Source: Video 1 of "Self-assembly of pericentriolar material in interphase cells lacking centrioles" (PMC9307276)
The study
The authors remove centrioles from RPE1 cells with centrinone B, an inhibitor of the kinase PLK4 that blocks centriole duplication. They combine this with gene knockouts to ask how PCM proteins and microtubules are organised in interphase. AKAP450 is a Golgi adaptor that recruits PCM; CAMSAP2 stabilises free microtubule minus ends.

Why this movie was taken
It is part of the characterisation of a line lacking AKAP450, CAMSAP2 and p53. Centrosome defects can cause prolonged mitosis and p53-dependent G1 arrest, so p53 was also removed. The cells shown are treated with centrinone B (label '+CentB'). This is label-free transmitted light, called phase-contrast in the caption; grey levels show relief and optical contrast, and no protein or DNA is marked. Single panel, one field, 1 min interval, about 15 h; printed clock in hh:mm, 00:00 to 14:58. Scale bar 5 µm.

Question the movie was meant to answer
What do these cells do over about 15 h with respect to the cell cycle; do any enter and complete division, and if so, how long does it take in each cell?

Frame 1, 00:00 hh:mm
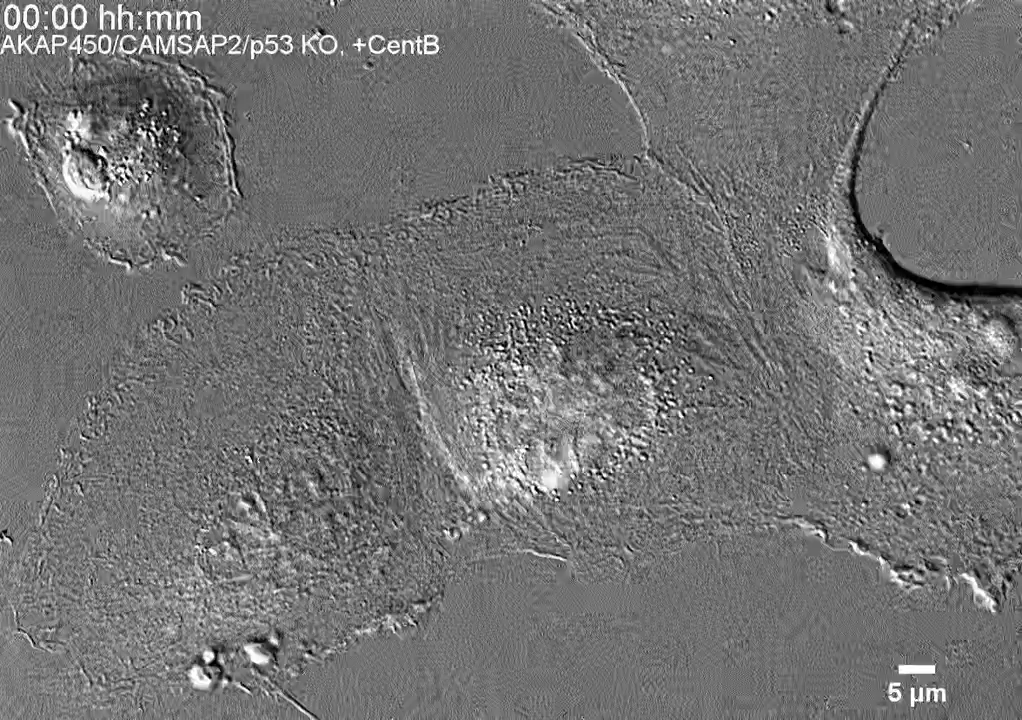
These are human RPE1 epithelial cells, which normally organise interphase microtubules from a centrosome and from the Golgi. Before division, RPE1 cells usually round up, and two centrosomes help build the spindle poles quickly, so mitosis typically takes well under an hour. Here PLK4 inhibition blocks centriole duplication, so centrioles are diluted out as cells divide. AKAP450 loss removes the Golgi's PCM adaptor, and CAMSAP2 loss leaves free minus ends unprotected. Other work shows that spindles can still assemble without centrioles, through chromatin- and PCM-based pathways, but often slowly; a prolonged mitosis would then arrest the daughters through p53, which is why p53 is also deleted. The movie asks whether these cells still enter mitosis and finish it, and how long that takes.

At the start, every cell in view appears to be in interphase: none is rounded, and no condensed chromosome plate or cleavage furrow is visible. The large central cells are thinly spread, with ruffled margins and straight, fibrous bundles, probably actin stress fibres under tension. Refractile granules, probably vesicles and other organelles, crowd around the central cell's presumed nuclear region. The isolated cell is smaller and thicker, but still attached and ruffling. Relief contrast cannot tell G1 from G2, so which cell will divide is still open.

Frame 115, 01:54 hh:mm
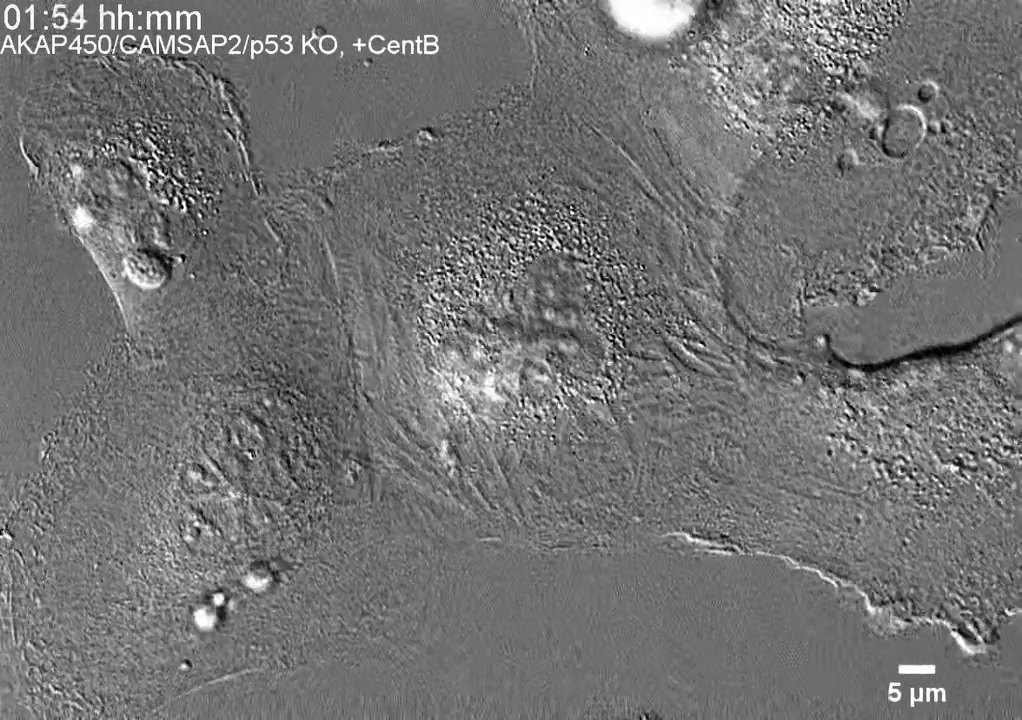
The cells remain in interphase and spend these two hours crawling and spreading; none of the fully visible ones rounds up or divides. The most active is the upper-right cell, which pushes a thin, ruffled lamella into the cell-free gap from about 00:20. It covers much of the gap by 01:54, overlapping or abutting its neighbour's smooth concave edge. Such edges are usually held taut by contractile actin cables, while the lamella is probably driven by Arp2/3-dependent actin assembly. Protrusion therefore continues despite the perturbed microtubule-organising sites.

The formerly isolated cell elongates and meets the lower-left cell after about 01:16. The central cell stays flat and keeps its stress fibres, with granules still ringing the presumed nucleus, so nothing suggests mitotic entry. Large clear vesicles, possibly macropinosomes, appear in the upper-right cell. A bright round body is present at the upper border by 01:36; it could be a mitotic cell, a dying cell or detached material, and too little is visible to decide.

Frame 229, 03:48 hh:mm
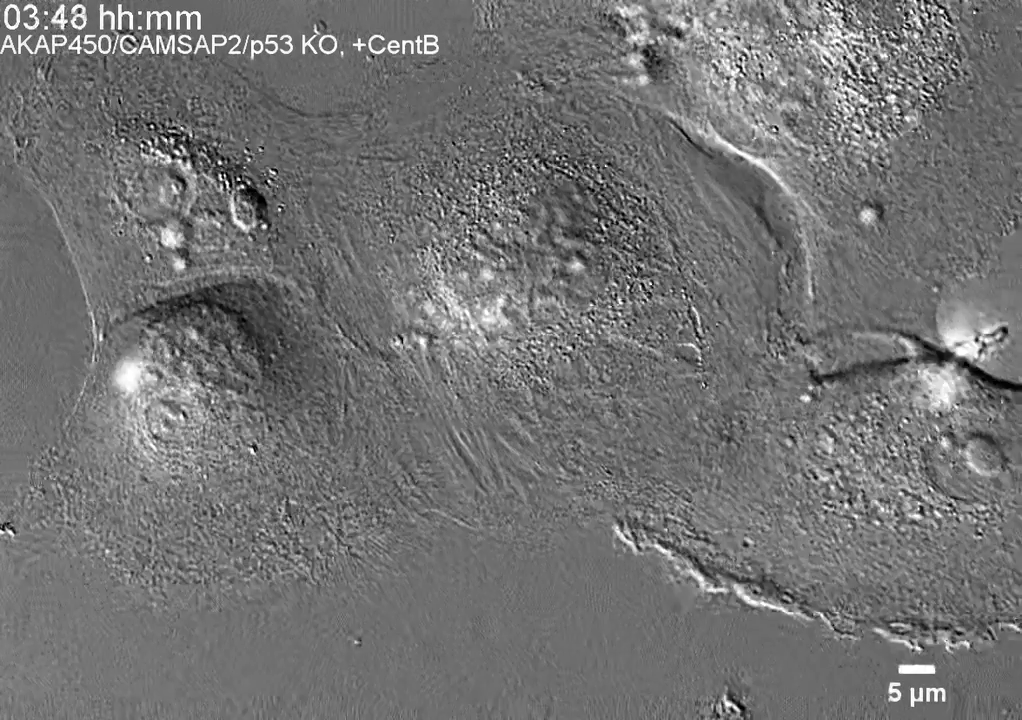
No cell divides in this interval, but the lower-left cell changes most and is now the one to watch. From about 02:32 its cell body gathers inward and shifts toward its upper-left neighbour, carrying its refractile droplets along. By 03:28–03:48 it has thickened into a dome with steep relief at its upper edge. This may be early mitotic rounding, in which adhesions loosen and cortical actomyosin tightens. However, a broad lamella remains spread below it and no chromosome plate is visible, so migratory contraction fits equally well.

The upper-right cell's lamella closes much of the remaining gap by 02:32. Its large vesicles are gone by 02:52, which suits macropinosomes shrinking or fusing with endosomes. From 02:52 a raised crescent marks its boundary with the central cell, probably a taut or folded overlapping edge. The central cell stays flat and in interphase.

The round body at the upper border breaks up or leaves view with no visible division. A bright body lodged at the right-hand junction from about 02:32 shrinks into irregular fragments, so it is probably debris.

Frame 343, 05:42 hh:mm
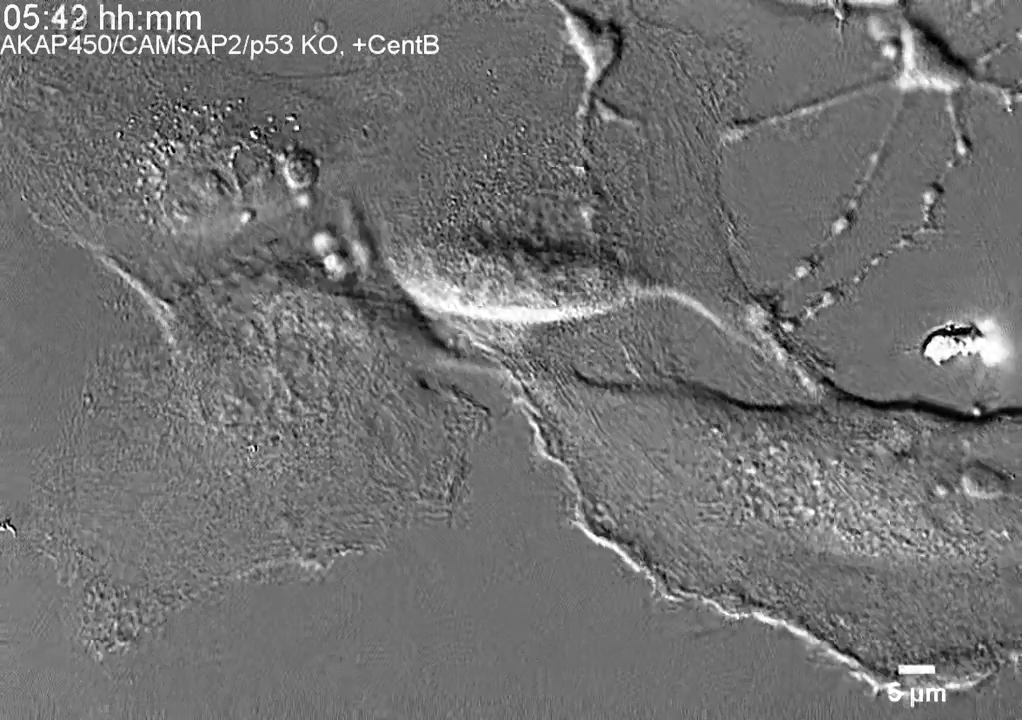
The lower-left cell was contracting and not entering mitosis. It stays domed until about 04:26, then flattens by 05:04 into one broadly spread cell, with no furrow or second daughter. This weakens the earlier mitotic-rounding reading; myosin-driven contraction followed by relaxation and respreading fits better.

The upper-right cell withdraws from the gap it had filled. Its edge pulls back from about 04:26, and by 05:24 most of its body has left view, leaving branched tethers still anchored near the central cell. These are probably retraction fibres; by 05:42 some are beaded, as membrane tubes do when they become unstable. Rounding cells leave such fibres too, but so do migrating ones, and the body is out of view.

The central cell now gives up its lower lamella, and from 05:04 its lower margin thickens into a steep, taut border. The lower-right cell's ruffling edge advances into the vacated area. The central cell's upper part remains spread, so this could be tail retraction or early rounding. No division is visible yet.

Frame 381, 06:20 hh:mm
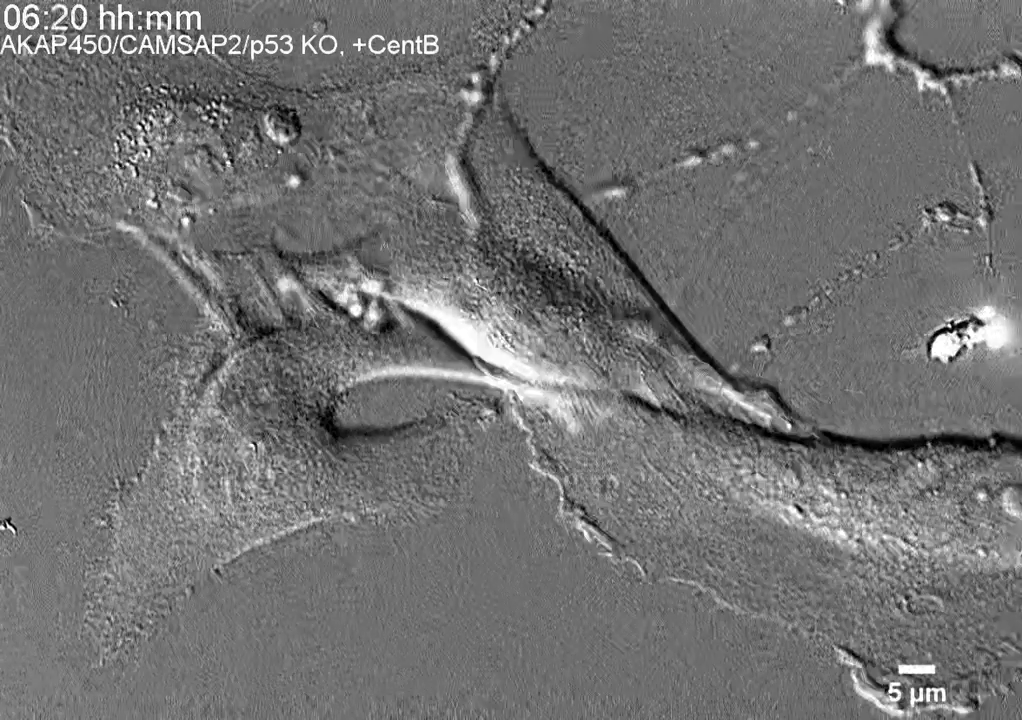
The central cell is contracting and releasing its hold on the substrate, still without dividing. It narrows slowly until about 06:14. By 06:20 its upper-right flank has recoiled inward to a straight, taut border. A step this quick after slow narrowing suggests that adhesions, probably at the corner held by a tether, let go under actomyosin tension. Its lower-left edge steepens as the body thickens, but the cell stays elongated and anchored at its ends, with no chromosome plate visible. Migratory retraction therefore fits better than mitotic rounding, though early rounding is not excluded.

The lower-left cell pulls in too. From 05:48 a cell-free bay opens between its remaining lamella and a strand reaching the central junction, with the smooth concave edges expected of contractile actin arcs between adhesions. By 06:20 the cell is narrow and branched, joined to its upper-left neighbour by short fibres.

The abandoned tethers thin, bead further and partly detach, consistent with membrane breakdown. The lower-right cell stays spread, in apparent interphase.

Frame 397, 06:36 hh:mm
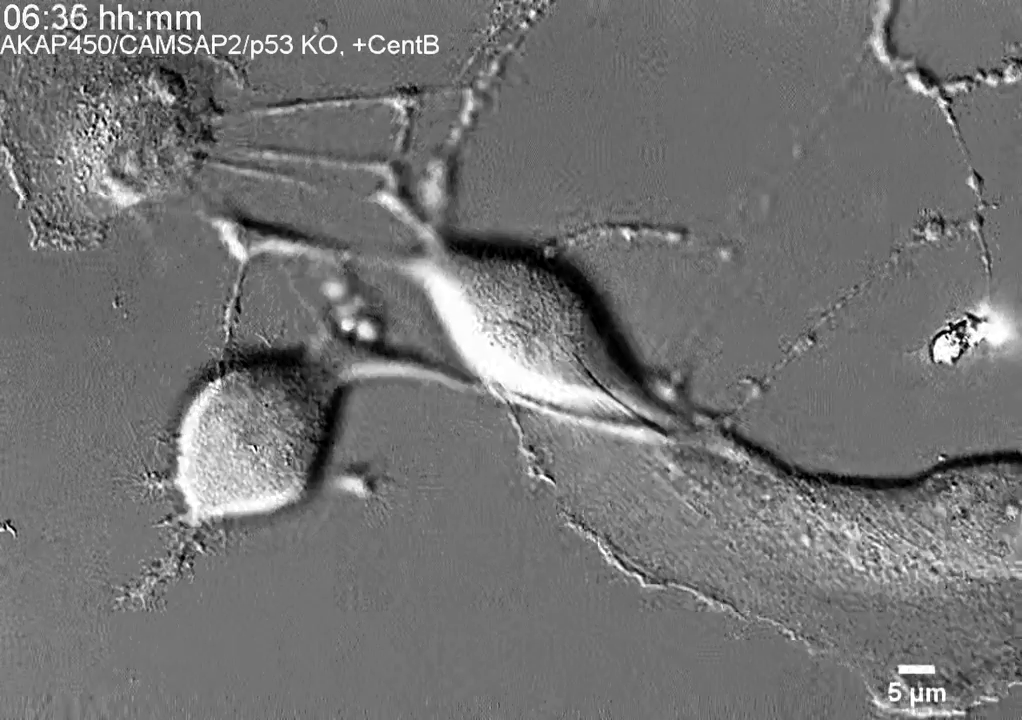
Two neighbouring cells, the lower-left and the central, now round up almost together, which makes mitotic entry the leading reading for both and weakens my earlier preference for migratory retraction. The lower-left cell is still spread at 06:24. Its margins then sweep inward, its right arm withdraws by 06:32, and by 06:36 it is a compact dome with fine fibres left where it had adhered. The central cell thickens into a spindle-shaped body, still held at its ends. In mitosis, adhesion disassembly, cortical actomyosin tension and osmotic swelling produce this shape, while retraction fibres keep the cell anchored.

Near-synchrony would suit sister cells, but their lineage is unseen. The upper-left cell also shrinks away, leaving long tethers, yet stays granular with a ruffled edge. A shared contraction or release of tension between attached cells therefore remains possible. No chromosome plate or furrow is visible, so this is only a provisional start for timing mitosis, about 06:24–06:36.

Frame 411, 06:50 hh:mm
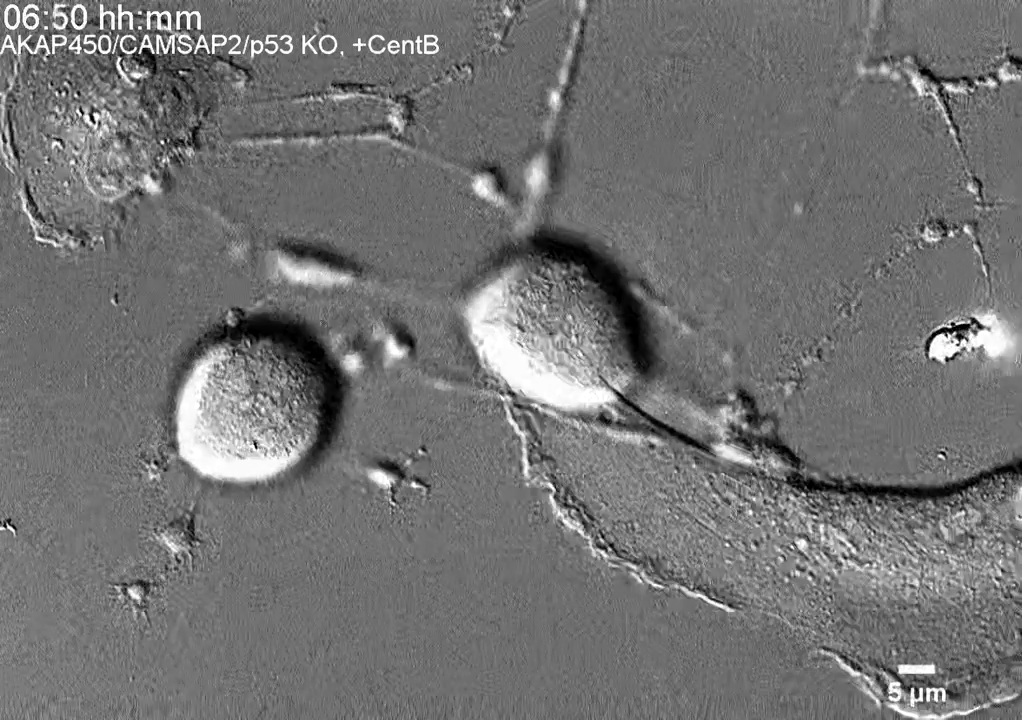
Both neighbouring cells carry their rounding through, which strengthens the mitotic-entry reading. The lower-left cell leads: its corners are drawn in by 06:40, its arm to the central junction thins and loses contact by about 06:44, and by 06:48-06:50 it is nearly spherical, about 21 µm across. The small spiky patches left around it are probably adhesion remnants and broken retraction fibres. The central cell lags by several minutes, shortening from a spindle to a plump ovoid that is still tethered above and toward the lower-right cell.

Cortical actomyosin tension with raised internal pressure, while adhesions disassemble, would give this smooth shape. Neither cell blebs, so apoptosis is less likely. The upper-left cell stays flat and regains a smooth, spread margin, which weakens the idea of one shared contraction.

The bridging strands, losing their attachments, collect into beads and a short thick remnant, as membrane tubes do when tension falls. No chromosome plate or furrow is discernible, so spindle assembly cannot be staged; rounding puts entry near 06:24-06:40 for the lower-left cell and slightly later for the central one.

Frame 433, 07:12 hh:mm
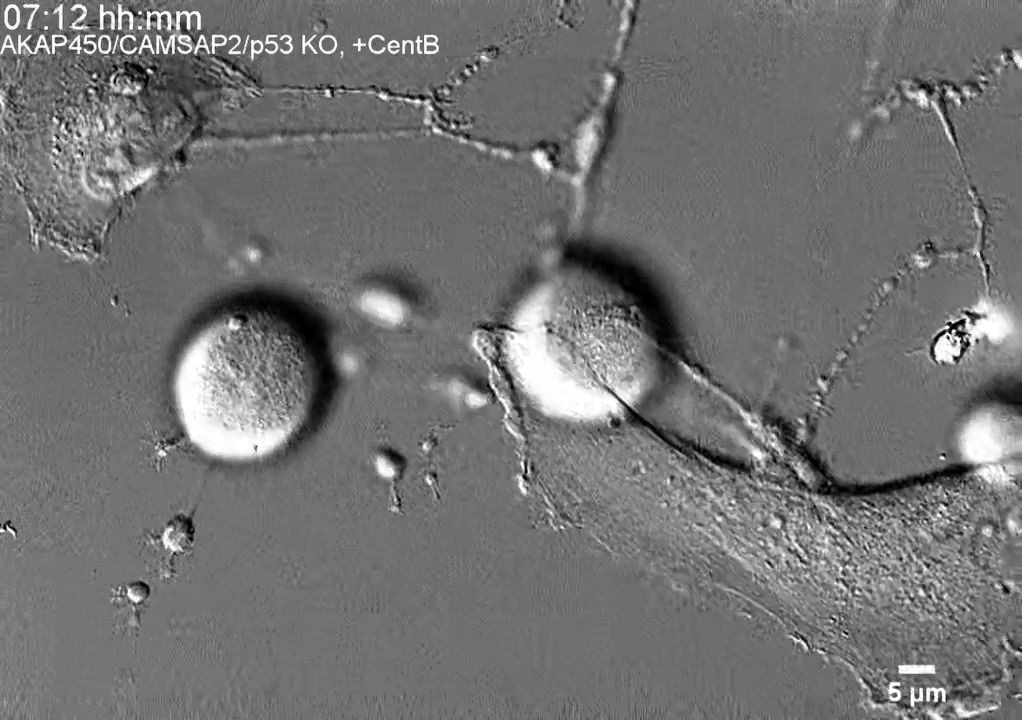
The lower-left cell holds its mitotic-like shape and the central cell now reaches it, so both are probably in early mitosis, before anaphase. The lower-left cell has stayed smooth and spherical since about 06:48, which requires sustained cortical tension and internal pressure; a transient contraction would probably have begun to respread. The central cell goes from ovoid to nearly spherical, about 22 µm across, by 07:08–07:12, still tethered above and toward the lower-right junction. Neither elongates or furrows. The lower-left cell is now roughly 30–50 minutes past rounding, the central one somewhat less. RPE1 cells with centrosomes take about 30 minutes from rounding to division (PMC4946878), so any delay is only beginning to show, and spindle assembly remains invisible.

The lower-right cell, still flat, pushes its ruffled edge up beside and apparently beneath the central cell, probably using substrate freed by its detachment. The abandoned adhesion patches and bridge fragment shorten into beads and an ovoid, as sealed membrane remnants do when tension is lost.

A rounded body enters at the right border from about 07:00; it may be another rounding cell, but too little is visible to judge.

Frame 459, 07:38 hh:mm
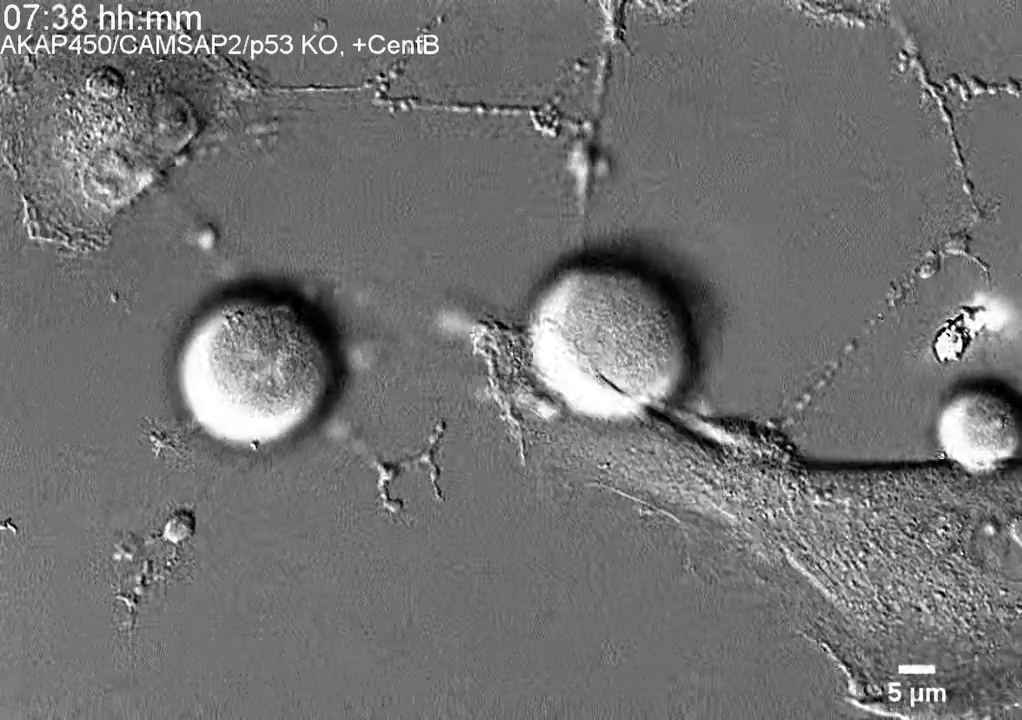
Both rounded cells remain in the mitotic-like state with no elongation or furrow, and the delay is becoming notable. Counted from rounding at 06:24–06:40, the lower-left cell is now about 60–75 minutes in, beyond a typical RPE1 mitosis; the central cell is slightly behind. Probably the spindle assembly checkpoint is holding anaphase back while acentriolar spindles slowly capture and align chromosomes. Neither chromosomes nor spindle can be resolved, so arrest by another cause is not excluded.

The central cell completes its rounding: the web joining it to the lower-right junction narrows to one strand by 07:34–07:38, and its upper tether thins as a membrane swelling moves away from the cell.

The lower-right cell loses ground, its front crumpling beside the central cell by 07:34 and its lower margin drawing in, while its upper edge pulls straight, as contractile actin would do. The round body at the right border is now seen to be only about 12 µm wide, so a full-sized mitotic cell is less likely.

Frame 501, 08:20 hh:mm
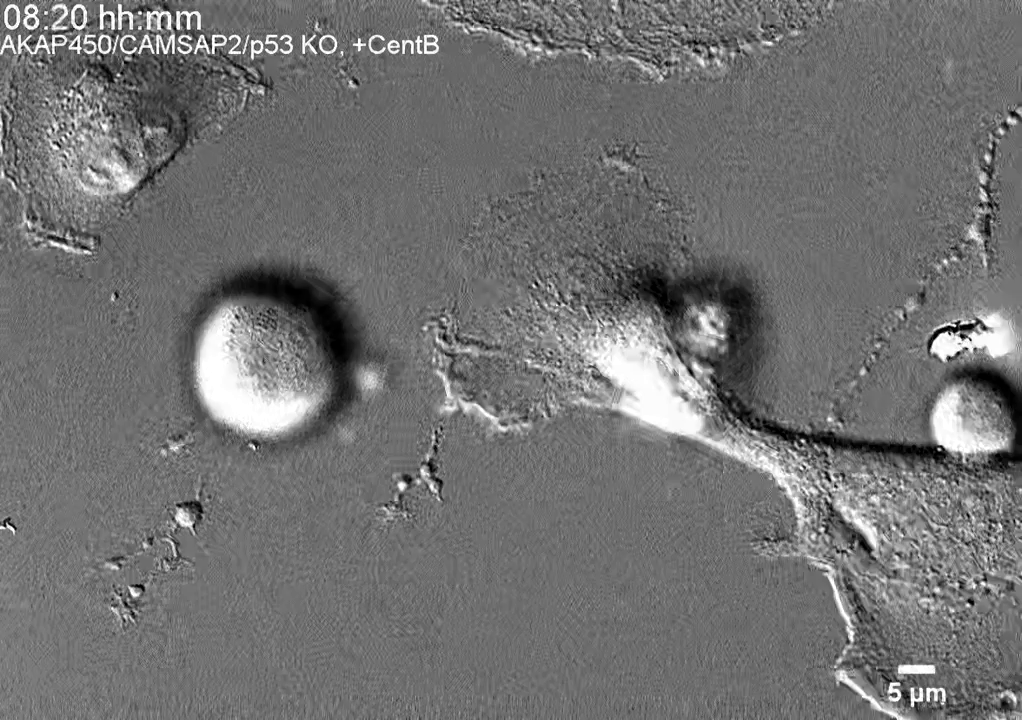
The central cell leaves its rounded, mitotic-like state abruptly, while its neighbour stays held in it. The central cell is still compact at 07:44, though narrower. By 07:52 it has become irregular, with an upward lobe, an out-of-focus mass on its lower-left and a blurred lobe with small blebs on its right. From 08:00 a ruffled lamella fans out, reaching widely by 08:20. This sequence suits anaphase onset, when falling CDK1 activity permits furrowing and polar blebbing, followed by adhesion rebuilding. Exit would then come roughly 65–75 minutes after rounding, slower than usual for RPE1.

Completed division is not established: the thick mass and the roughly 10 µm raised body could be unequal daughters, but also a bleb or fragment after failed cytokinesis. Overlap with the lower-right cell, whose front narrows into a taut stalk, obscures boundaries.

The lower-left cell remains round without a furrow, now about 100–115 minutes in, consistent with continued checkpoint delay. Its different outcome argues against a shared contraction.

